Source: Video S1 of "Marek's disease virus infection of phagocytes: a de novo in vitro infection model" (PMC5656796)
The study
The authors co-culture chicken bone marrow-derived macrophages or dendritic cells with chicken embryo fibroblasts infected with Marek's disease virus (MDV), a herpesvirus that is strictly cell-associated in culture, to try to set up an in vitro model for studying the virus with phagocytes.

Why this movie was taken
To look at possible ways MDV could pass between cells. Macrophages grown for 4 days with chicken CSF-1 received sorted infected fibroblasts (CD45-negative, EGFP-positive; 1×10^5 added to 1×10^6 macrophages per chamber) and were imaged live from the day of infection. The virus is recombinant CVI988 with UL41 replaced by EGFP under a murine promoter, so green is EGFP from the virus construct or material carrying it. Grey appears to be transmitted light. Single view, confocal, 63× oil objective, one image every 10 s for about 10 min; the printed clock runs from 0 to 9 min 50 s. Red scale bar, length not stated.

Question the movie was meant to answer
Where is the green signal relative to the macrophages, and how does it behave over time?

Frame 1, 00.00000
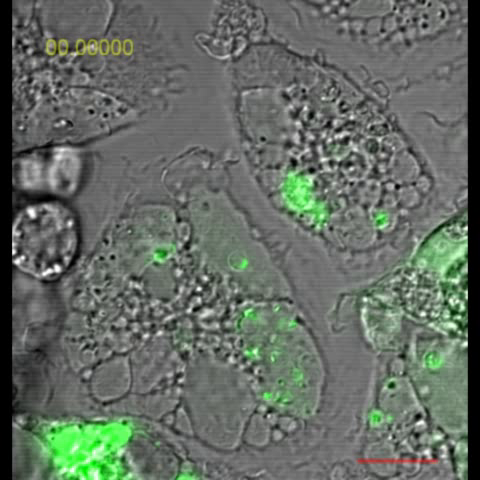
These are chicken macrophages, grown in CSF-1 and given fibroblasts infected with Marek's disease virus. Macrophages normally survey their surroundings with ruffles, engulf dying cells and debris, and pass the cargo through maturing phagosomes to lysosomes for digestion. Because this virus is cell-associated in culture, a macrophage would have to acquire it from an infected cell or its fragments, by engulfment or by contact or fusion. The movie asks which route the EGFP suggests. EGFP here is a free reporter rather than a virion tag, so it can mark ingested fibroblast contents as well as new expression from a viral genome.

Uptake seems to have already happened. Thin ruffles edge the spread macrophages, and granules and large clear vacuoles crowd their cytoplasm; vacuoles alone prove little, since adherent chicken marrow cultures are vacuolated without virus (PMC9812659). In the upper and central macrophages most EGFP is confined to clumps, spots and small rings, including a bright mass beside the granular region of the upper cell and many spots within a rounded, faintly fluorescent area of the central one. That fits phagosomes holding infected-cell debris. The central macrophage also has a weak diffuse signal, which could be leaked or newly made EGFP, or autofluorescence. Two cells look different. In the right-hand cell, and in the intensely bright material at the lower edge, EGFP fills the substance between rounded EGFP-poor bodies or vacuoles, as cytoplasmic EGFP would. They are probably infected cells, of a type one frame cannot tell. The round, refractile cells nearby lack clear EGFP.

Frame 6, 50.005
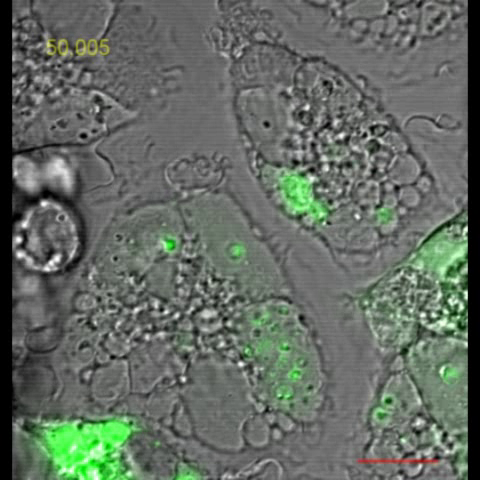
The macrophages are holding their EGFP cargo in fluid-filled compartments rather than passing it between cells. In the central cell's rounded area, the EGFP spots and dark granules change places every 10 s yet stay inside the same boundary. Single bright bodies in the smooth areas above it wander more modestly. This back-and-forth without net direction suggests particles jostling freely in the lumen of large vacuoles, probably phagosomes or phagolysosomes holding infected-cell fragments, rather than vesicles pulled along microtubules. It also changes the first reading: some of the weak diffuse signal may be EGFP dissolved in vacuolar fluid, not cytosolic leakage or new synthesis. The upper cell's bright mass barely moves, so its cargo is probably tightly packed or held in place.

At their edges the macrophages keep remodelling: the central cell's ruffle crumples, another ruffle unfolds beside the refractile cells, and the hooked ruffle of the right-hand cell withdraws. I see no EGFP body being engulfed or crossing between cells.

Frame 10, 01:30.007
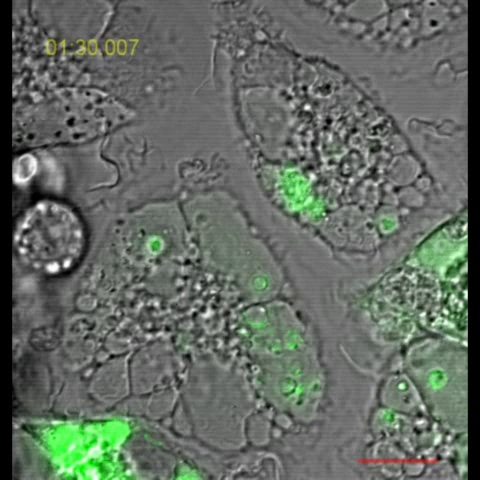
The macrophages still keep their EGFP cargo inside the compartments that held it, but the large bodies now travel further. In the central cell's right-hand smooth area, one body holds still until about 1:00, moves toward the boundary with the spotted area by 1:20, then slows beside it without crossing. Free drift through watery vacuolar fluid still fits, but this directed run could also be a phagosome pulled by motors. The left-hand body moves outward, then partly returns. Its growing halo may only be a change of focus, so it doesn't show new EGFP synthesis.

In the right-hand group, two bodies that lay almost touching separate between 1:00 and 1:10, and by 1:20 a membrane partition is visible between them. They were therefore probably cargo in neighbouring vacuoles that had come up against the same wall, not two particles in one vacuole. The spotted area keeps reshuffling, while the upper cell's packed mass stays put.

At the surface, the central cell's ruffle collapses further and a thin process, probably a ruffle edge or filopodium, appears at the upper cell's tip by 1:20. Neither carries visible EGFP.

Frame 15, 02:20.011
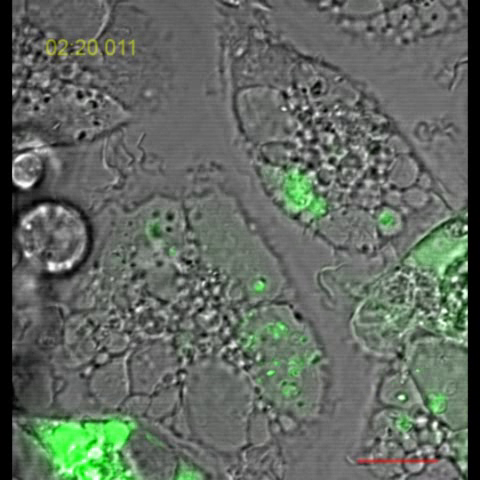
The macrophages still keep their EGFP cargo within the same compartments, and the new movement looks more like particles suspended in fluid than transport on microtubules. In the central cell's left smooth area, the body appears as a ring, a short bright rod, then a blurred ring, before shifting outward by 2:20 while dark granules regroup around it. An irregular fragment tumbling through the focal plane would do this. A satellite spot seen at 1:50 and 2:20 is missing in between, so I would not call it fragmentation. The right-hand body only jitters beside the boundary, which weakens my suggestion of a motor-driven run. In the right-hand group, one large body drifts toward its compartment's edge.

The cell surface is more active. The right-hand cell spreads a rounded veil, probably actin-driven, mostly between 1:30 and 1:50, while the central cell's ruffle fades. From about 2:10 the right-hand cell also raises a hooked ruffle with faint EGFP along it. Its end lies close to a short stub on the upper macrophage's nearest corner by 2:20, but a narrow gap remains.

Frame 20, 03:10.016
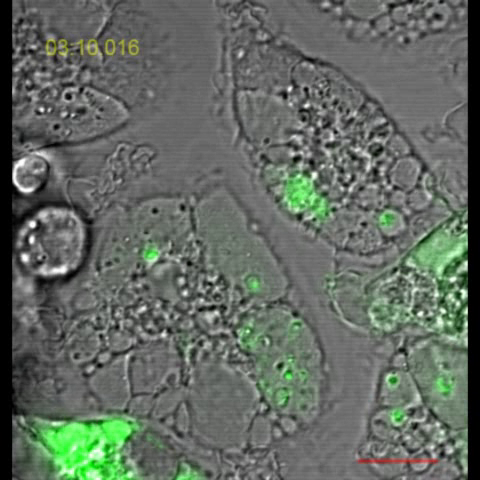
The EGFP-positive right-hand cell and the upper macrophage now appear to make contact. The right-hand cell withdraws its rounded veil while its hooked process joins a thin sheet, probably by actin-driven ruffling, forming a broad loop by 3:10 that could close into a macropinosome, though I see no closure. From about 2:40 the upper macrophage's stub has become a thin straight process that spans the gap to the loop's folded, EGFP-bright tip, and it is still there at 3:10. It is probably a filopodium or a retraction fibre. The process itself shows no visible EGFP and no body moves along it, so this is contact at most.

Inside the macrophages the cargo still wanders in place. In the central cell, the left-hand body creeps for about 40 s, then moves faster toward the granular region between 3:00 and 3:10, ending beside it as a compact spot. One such step cannot separate drift from motor pulling, and its sharpening is probably tumbling or refocusing. In the right-hand group, the large body comes back from its compartment's edge, again favouring loose suspension. Next to the refractile cells, the long ruffle folds into a crumpled mesh without visible EGFP.

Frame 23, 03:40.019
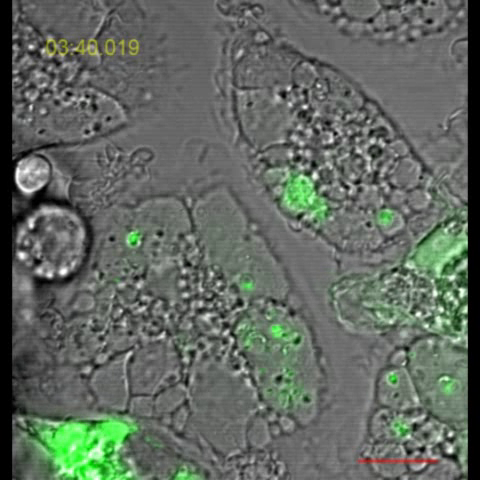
The thin process from the upper macrophage still seems to reach the EGFP-positive cell through 3:30, with no EGFP body on it. Meanwhile the EGFP-positive cell turns its open loop into a textured lobe, mostly between 3:30 and 3:40. Cytoplasm probably flowed into it, or the sheet folded over; I see no macropinosome sealing off. By 3:40 the lobe's edge is drawing down from the process, so the contact is thinning.

The macrophages keep their EGFP cargo, and its reversals again favour loose particles in fluid. In the central cell, the left-hand body drifts back outward over the whole 30 s. The right-hand body appears as a compact spot against the spotted area's boundary at 3:20, then as a ring away from it by 3:30, so it does not cross. In the right-hand group, one body loses its EGFP at 3:20 and 3:30 and regains it by 3:40; movement through the focal plane explains that better than quenching or digestion.

Near the refractile cells, the crumpled ruffle sends out a thin strand by 3:20 that seems to reach the upper-left macrophage, then fans into pointed folds. The strand carries no visible EGFP, so contact here does not show transfer.

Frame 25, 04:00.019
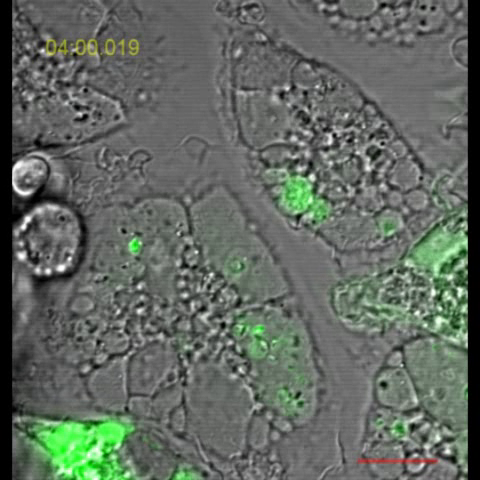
The apparent contact between the upper macrophage and the EGFP-positive cell breaks. By 3:50 the lobe's edge has pulled away and the upper cell's thin process hangs as a short stub with a gap below it, still open at 4:00. Nothing fluorescent is left on the stub or appears in the upper cell, so a contact of about a minute ended without visible transfer.

The macrophages still hold their EGFP cargo in separate compartments. The central cell's right-hand body retreats steadily from the spotted area's boundary, while that boundary becomes a clear line reaching the cell edge, probably a membrane between two vacuoles. The left-hand body creeps back toward the granular region, consistent with drift in fluid.

In the right-hand group, the small compartment loses its bright EGFP spot by 3:50, leaving a dark granule; as before, a change of focus is likelier than digestion. The neighbouring large body leaves its place between 3:50 and 4:00. A bright spot at the edge of view may be the same body, so I can't say it left the vacuole. Near the refractile cells, a thin web withdraws and the crumpled ruffle loosens into hooks.

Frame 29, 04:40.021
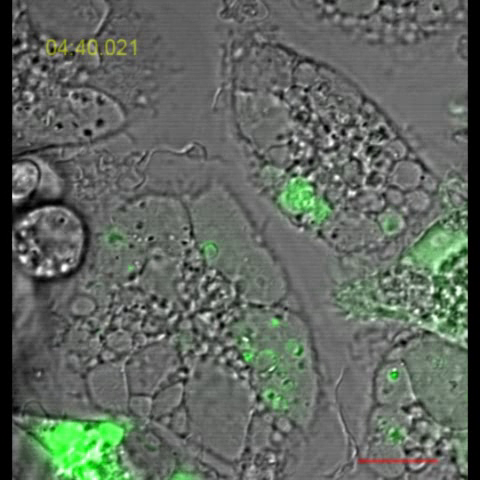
The macrophages still keep their EGFP cargo inside the same compartments, and one return strengthens the focus explanation. In the right-hand group, the small compartment that showed only a dark granule regains EGFP from 4:10 and holds a bright spot by 4:40, so its cargo had not been digested.

In the central cell, the right-hand body stays nearly still until 4:30, first as a faint ring and then as a ring with a bright cap on one side, as a round body unevenly loaded with EGFP might look when it turns. By 4:40 a ring lies along the granular region, close to the boundary with the left smooth area but not across it. If this is the same body, one fast step after a pause could be a fluid current or a motor pull. The left-hand body drifts outward and blurs.

The right-hand cell crumples its EGFP-positive lobe into a ragged edge by 4:30, probably as ruffles fold back. Near the refractile cells, a thin process lengthens until it seems to meet the crumpled ruffle, again without visible EGFP.

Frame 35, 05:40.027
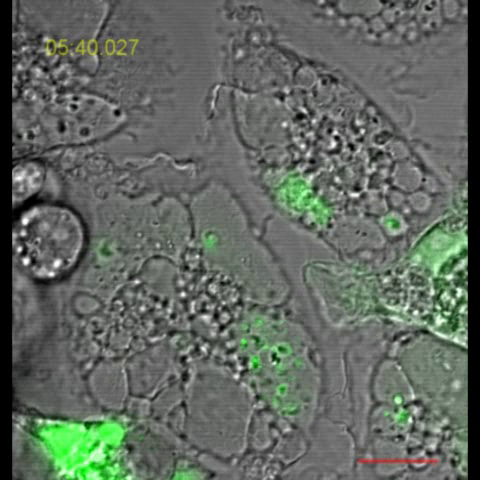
The EGFP-positive right-hand cell now makes its boldest advance, pushing a broad, thin veil toward the central macrophage. The veil is faint at 5:00, well spread by 5:10–5:20, then slows and gains a sharp, folded rim. Actin polymerisation probably drives it. The diffuse EGFP fades toward its leading edge, as soluble EGFP would in so thin a layer of cytoplasm. A gap to the central cell remains, so I see neither contact nor transfer. The central macrophage makes its own, smaller move: a thin process without visible EGFP lengthens from its flank into the gap facing the upper macrophage.

The cargo bodies keep moving inside the macrophages. In the right-hand group, the small compartment's body alternates between dark and EGFP-bright, sometimes every 10 s, far too quickly for digestion and resynthesis. Its centre also turns from dark to bright in transmitted light, as a particle does when it passes through focus. It ends beside the cargo below, at the boundary, and I can't tell whether it crossed. In the central cell, the right-hand body nearly disappears at 5:10 and returns close to the same place, while the left-hand body drifts outward. The spotted area reshuffles within its boundary.

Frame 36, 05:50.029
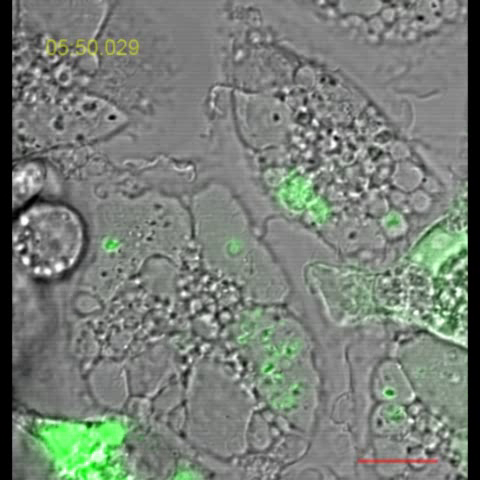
The macrophages still keep their EGFP cargo where it was, and this step settles one doubt. In the right-hand group, the small compartment's body moves back from its lower boundary and sits clearly on its own side, with a visible partition between it and the cargo below, so the earlier closeness was not a crossing.

In the central cell, the right-hand body travels away from the granular region into the open vacuole and becomes a faint ring. The left-hand body shifts slightly and sharpens into a bright spot while other bodies do not brighten, so it has probably moved or turned into the fluorescence slice; this is not new EGFP. The paler background comes from brighter transmitted light over the whole field. The spotted area reshuffles within its boundary.

The EGFP-positive veil stalls: its rim sharpens and its lower edge pulls in slightly, probably as protrusion gives way to folding. It still does not touch the central macrophage. On the flank facing the upper macrophage, the central cell's thin process bends over into an arc that runs close to the upper cell beside its packed mass, without carrying visible EGFP.

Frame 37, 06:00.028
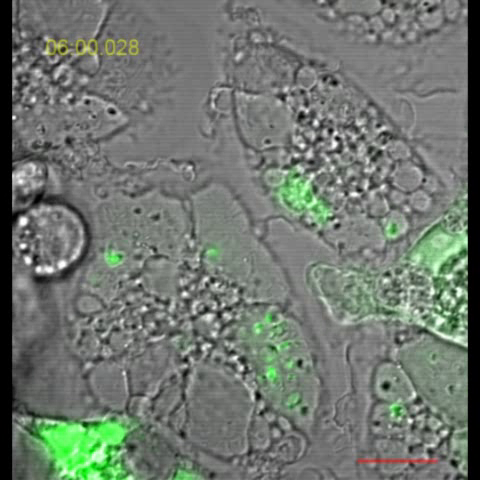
The macrophages still keep their EGFP cargo in its compartments, and the cargo again moves as if loose in fluid. In the central cell, the right-hand body reverses its last run and swings back to the granular region, near the partition with the left smooth area but not across it. The left-hand body shifts toward the same region and the spotted area reshuffles. In the upper cell, a dark granule without EGFP sinks to the far side of its clear vacuole in the same 10 s, so such travel is not peculiar to the infected-cell material.

In the right-hand group, the small compartment's body loses its EGFP while a dark granule remains. Confocal fluorescence comes from a thinner slice than transmitted light, so bobbing out of focus still fits best.

The EGFP-positive veil holds its position, still short of the central macrophage. The central cell extends the arc on its flank along the edge of the upper macrophage, probably the rim of a new ruffle. The upper cell's hooked ruffle and the tip of the ruffle near the refractile cells both curl into small loops, possibly an early step in macropinocytosis. None of these carries visible EGFP.

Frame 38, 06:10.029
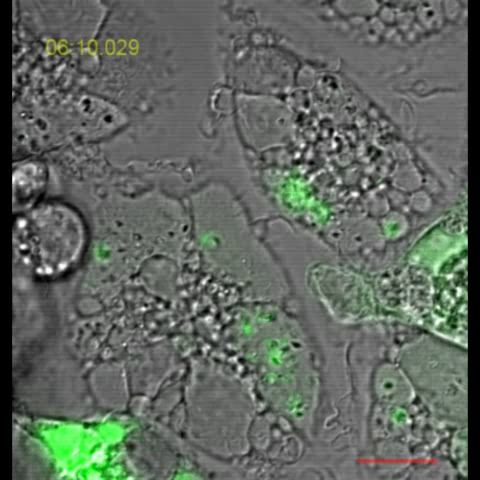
The macrophages keep the EGFP cargo in the same compartments, and the cargo again reverses as loose particles in fluid would. In the central cell, the left-hand body swings outward, undoing its last step. The right-hand body slides a short way along the partition, away from the granular region, and becomes partly ring-like without crossing. The spotted area reshuffles inside its boundary.

In the right-hand group, the small compartment's dark granule regains a faint EGFP rim after a small shift. This supports one particle slipping in and out of the fluorescence slice. Dark granules look crisper because the transmitted light returns to its usual level, which is not a change in the cells.

The EGFP-positive veil stays short of the central macrophage and gains internal creases, probably as its thin sheet folds. The central cell's flank arc keeps curling beside the upper macrophage, and the upper cell's hooked ruffle tightens into a compact loop. I can't see whether that loop seals into a macropinosome, and neither ruffle carries visible EGFP.

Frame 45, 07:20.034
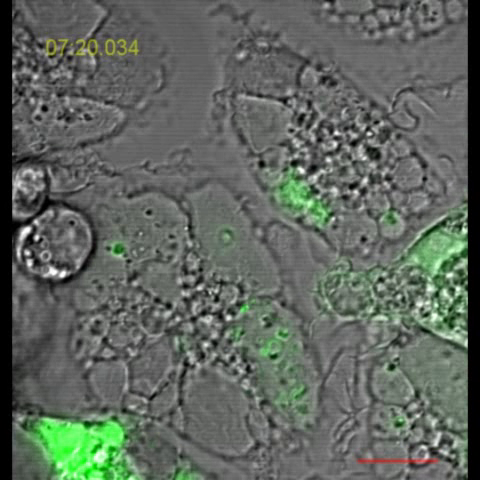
The EGFP-positive cell now turns toward the upper macrophage. A small rounded protrusion rises from it at about 6:40 and meets the upper cell's thin corner by about 7:00, remaining there at 7:20; EGFP marks the protrusion, but I see none entering the upper cell. Its veil toward the central macrophage meanwhile shrinks to a creased lobe, giving back less than half of its advance, while a thin rounded sheet starts from its lower side toward the same macrophage.

The central macrophage meets the upper one with its own ruffle: the flank arc becomes a rounded veil that lies close against the upper cell by about 6:30 and is folding inside by 7:10. It carries no visible EGFP. Elsewhere a rounded veil opens beside the refractile cells between 6:40 and 7:00, the upper cell's left hook shrinks while a longer hooked ruffle rises from its opposite flank, and thin folds branch between the central cell and the right-hand group.

The cargo stays contained. The central cell's left-hand body moves inward between 6:40 and 7:00, then slips partly back; the right-hand body swings beside the partition, ending as a ring in the open vacuole. In the right-hand group, the small compartment's body rises to its upper boundary, still inside.

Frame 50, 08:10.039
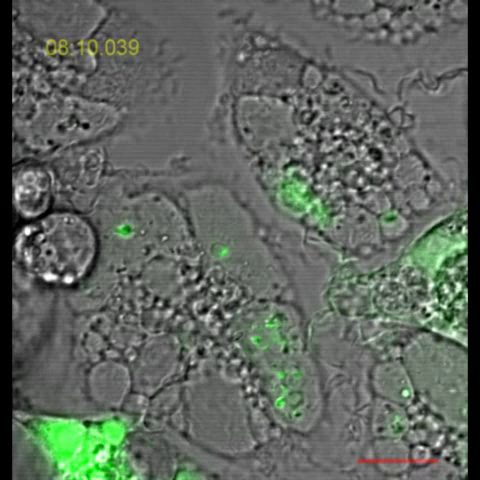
The EGFP-positive cell strengthens its contact with the upper macrophage. Its protrusion broadens against the upper cell's corner from about 7:40 and becomes a tapering neck joining the two, still there at 8:10, when a thin ruffle also opens along the upper cell's flank from the junction. EGFP reaches the neck, but I see no body in it and no new signal in the upper cell, so this shows contact at most, not fusion or transfer. Toward the central macrophage, its lower sheet spreads into a rounded veil whose rim comes right up to that cell's edge from about 7:50, too close to be sure of a gap.

The cargo stays inside the macrophages. In the central cell, the left-hand body drifts outward and dims by 7:40, then brightens as it swings inward. The right-hand body approaches the partition, then backs away. In the right-hand group, the small compartment's body falls from its upper to its lower boundary, undoing its earlier rise. The spotted area's fragments gather into two clusters within one outline, so I would not call it division.

Elsewhere, the central cell's own flank veil crumples and fades by 7:50, the veil beside the refractile cells crumples, and the upper cell's hooked ruffle tightens into a small loop, possibly macropinocytic.

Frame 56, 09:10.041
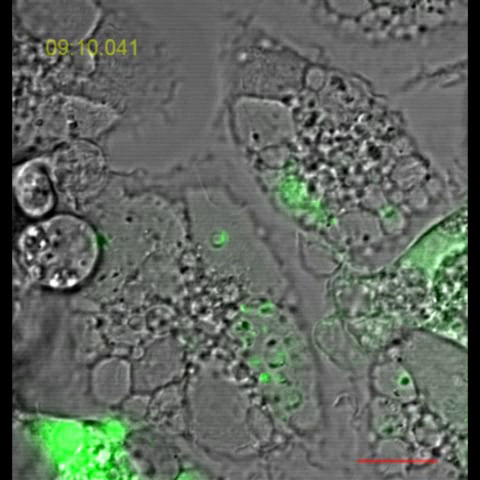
The EGFP-positive cell now seems to touch two macrophages at once. It keeps its junction with the upper macrophage, from which a thin triangular ruffle spreads along the upper cell's flank. The rounded sheet on its other side also meets the central macrophage, their outlines merging at about 8:40–9:00 before they begin to part by 9:10. No EGFP body crosses at either place, and overlapping edges in one plane could look the same, so this is apparent contact, not transfer.

The central macrophage's left-hand EGFP body has drifted to the rim of the larger refractile cell. It moves slowly until 8:30, jumps to the rim by 8:40, then stays there to 9:10. It may have reached the vacuole's edge or been trapped where the refractile cell overlies the macrophage. That cell's dark optical edge makes the body look dimmer, and no EGFP appears clearly inside it, so I see no transfer.

Beside it, the crumpled veil rounds up into a creased disc by 8:50, probably a ruffle folding onto itself; I cannot see whether it seals into a macropinosome. The spotted area's two clusters disperse again within one outline, confirming rearrangement rather than division. The right-hand body hovers and reappears as a ring, still in its vacuole.

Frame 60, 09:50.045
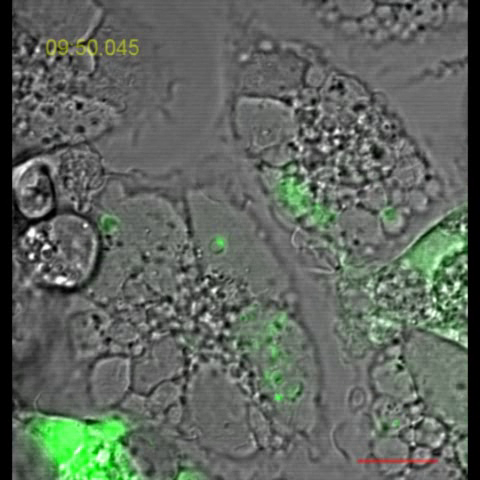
The macrophages end the movie with their EGFP cargo still in its compartments. In the central cell, the left-hand body comes off the refractile cell's rim by 9:20, then moves back along the vacuole's edge to end as a bright ring. It was therefore not trapped under that cell, nor passed to it. The right-hand body swings toward the partition and back, while the right-hand group's small compartment again alternates between an EGFP rim and a dark granule.

The EGFP-positive cell folds its lower sheet and withdraws it into a ragged lobe by 9:50, reopening a clear gap to the central macrophage. Its contact with the upper macrophage persists as the ruffle there crumples. Faint EGFP marks the junction, but no body crosses it.

Over these ten minutes, the distinct EGFP bodies behave mostly like engulfed infected-cell material, probably taken up earlier. The upper cell's packed mass has dimmed by about a third since the start, and the fluid of the right-hand group's large vacuole by about 40%. Bleaching, digestion, acidification or slow defocus could each contribute. Without a virion marker, the movie cannot show whether the macrophages became infected or whether virus passed at the contacts.

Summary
Macrophages engulf dying cells and debris into phagosomes, which normally mature into digestive phagolysosomes, while actin-driven ruffles sample their surroundings. Here most uptake had probably happened before 0:00: EGFP already sat in clumps, spots and rings inside several vacuolated macrophages. The upper cell kept its mass in place, as if tightly packed, though it dimmed by about a third. In the central cell, the spots kept reshuffling within one outline, and larger bodies wandered and reversed (about 3:00–4:00 and 5:40–6:10), mostly like particles suspended in vacuolar fluid. Brief losses of EGFP fit movement through focus better than digestion.

The surface was busier. A ruffling cell with diffuse EGFP made a loop that a thin process from the upper macrophage seemed to reach from about 2:40 to 3:30, then broke contact by 3:50. It spread a veil toward the central macrophage at 5:00–5:20, which stalled and partly folded back by 7:20. By about 7:00 it met the upper macrophage again and stayed joined to 9:50, and a second sheet abutted the central macrophage at about 8:40–9:00 before withdrawing. The central macrophage also raised its own ruffle against the upper cell (5:50–7:30). I saw no engulfment of an EGFP body and none passing between cells.

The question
Partly answered. Most distinct EGFP bodies lie within macrophage outlines, apparently in vacuoles (0:00, 3:10, 9:50). They move within those compartments, without a visible crossing between cells. Diffuse EGFP fills the ruffling right-hand cell and its veil (5:40, 6:10), and an intensely bright, probably infected cell lies at the lower edge. The contacts show apparent touching, not transfer. Engulfed infected-cell material is the likeliest source of the bodies, but uptake itself was not filmed. In the same kind of co-culture, 11–38% of macrophages, depending on chicken line, were scored as infected after one day by flow cytometry (PMC6409778). If that score rests on EGFP, cells holding engulfed EGFP could count too. One focal plane, ten minutes and a free EGFP reporter cannot establish virus location, macrophage infection or the route of passage.

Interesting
1. The right-hand cell ruffles like a macrophage yet carries diffuse EGFP around an EGFP-poor round body (5:40, 6:10), so its EGFP is probably cytoplasmic rather than in a phagosome. In the paper's other movie, vacuolated ruffling cells show the same pattern, with EGFP-poor vacuoles. It could be an infected macrophage, a fusion product or an infected fibroblast. I am confident of the pattern, not of its cause. Macrophage markers, viral-protein staining and differently labelled membranes would separate these.

2. Neighbouring compartments differ: the central cell's spotted area and upper smooth areas hold more diffuse EGFP than its large lower vacuole. They may differ in contents, age or acidity, since acid dims EGFP. Vacuolar EGFP also fades during the movie faster than the field as a whole, which bleaching, digestion or defocus could cause. I am moderately sure of the difference, because autofluorescence could contribute. Lysosomal and pH dyes, fluid tracers and uninfected controls would test this.

3. The EGFP-positive cell contacts the upper macrophage twice, for about one minute (2:40–3:30) and for almost three minutes (about 7:00 to 9:50). These could be routes for spread or ordinary ruffle contact. I am fairly sure of proximity and unsure of membrane continuity. Z-stacks, a tagged MDV capsid, and photobleaching or dye transfer across the junction would help.

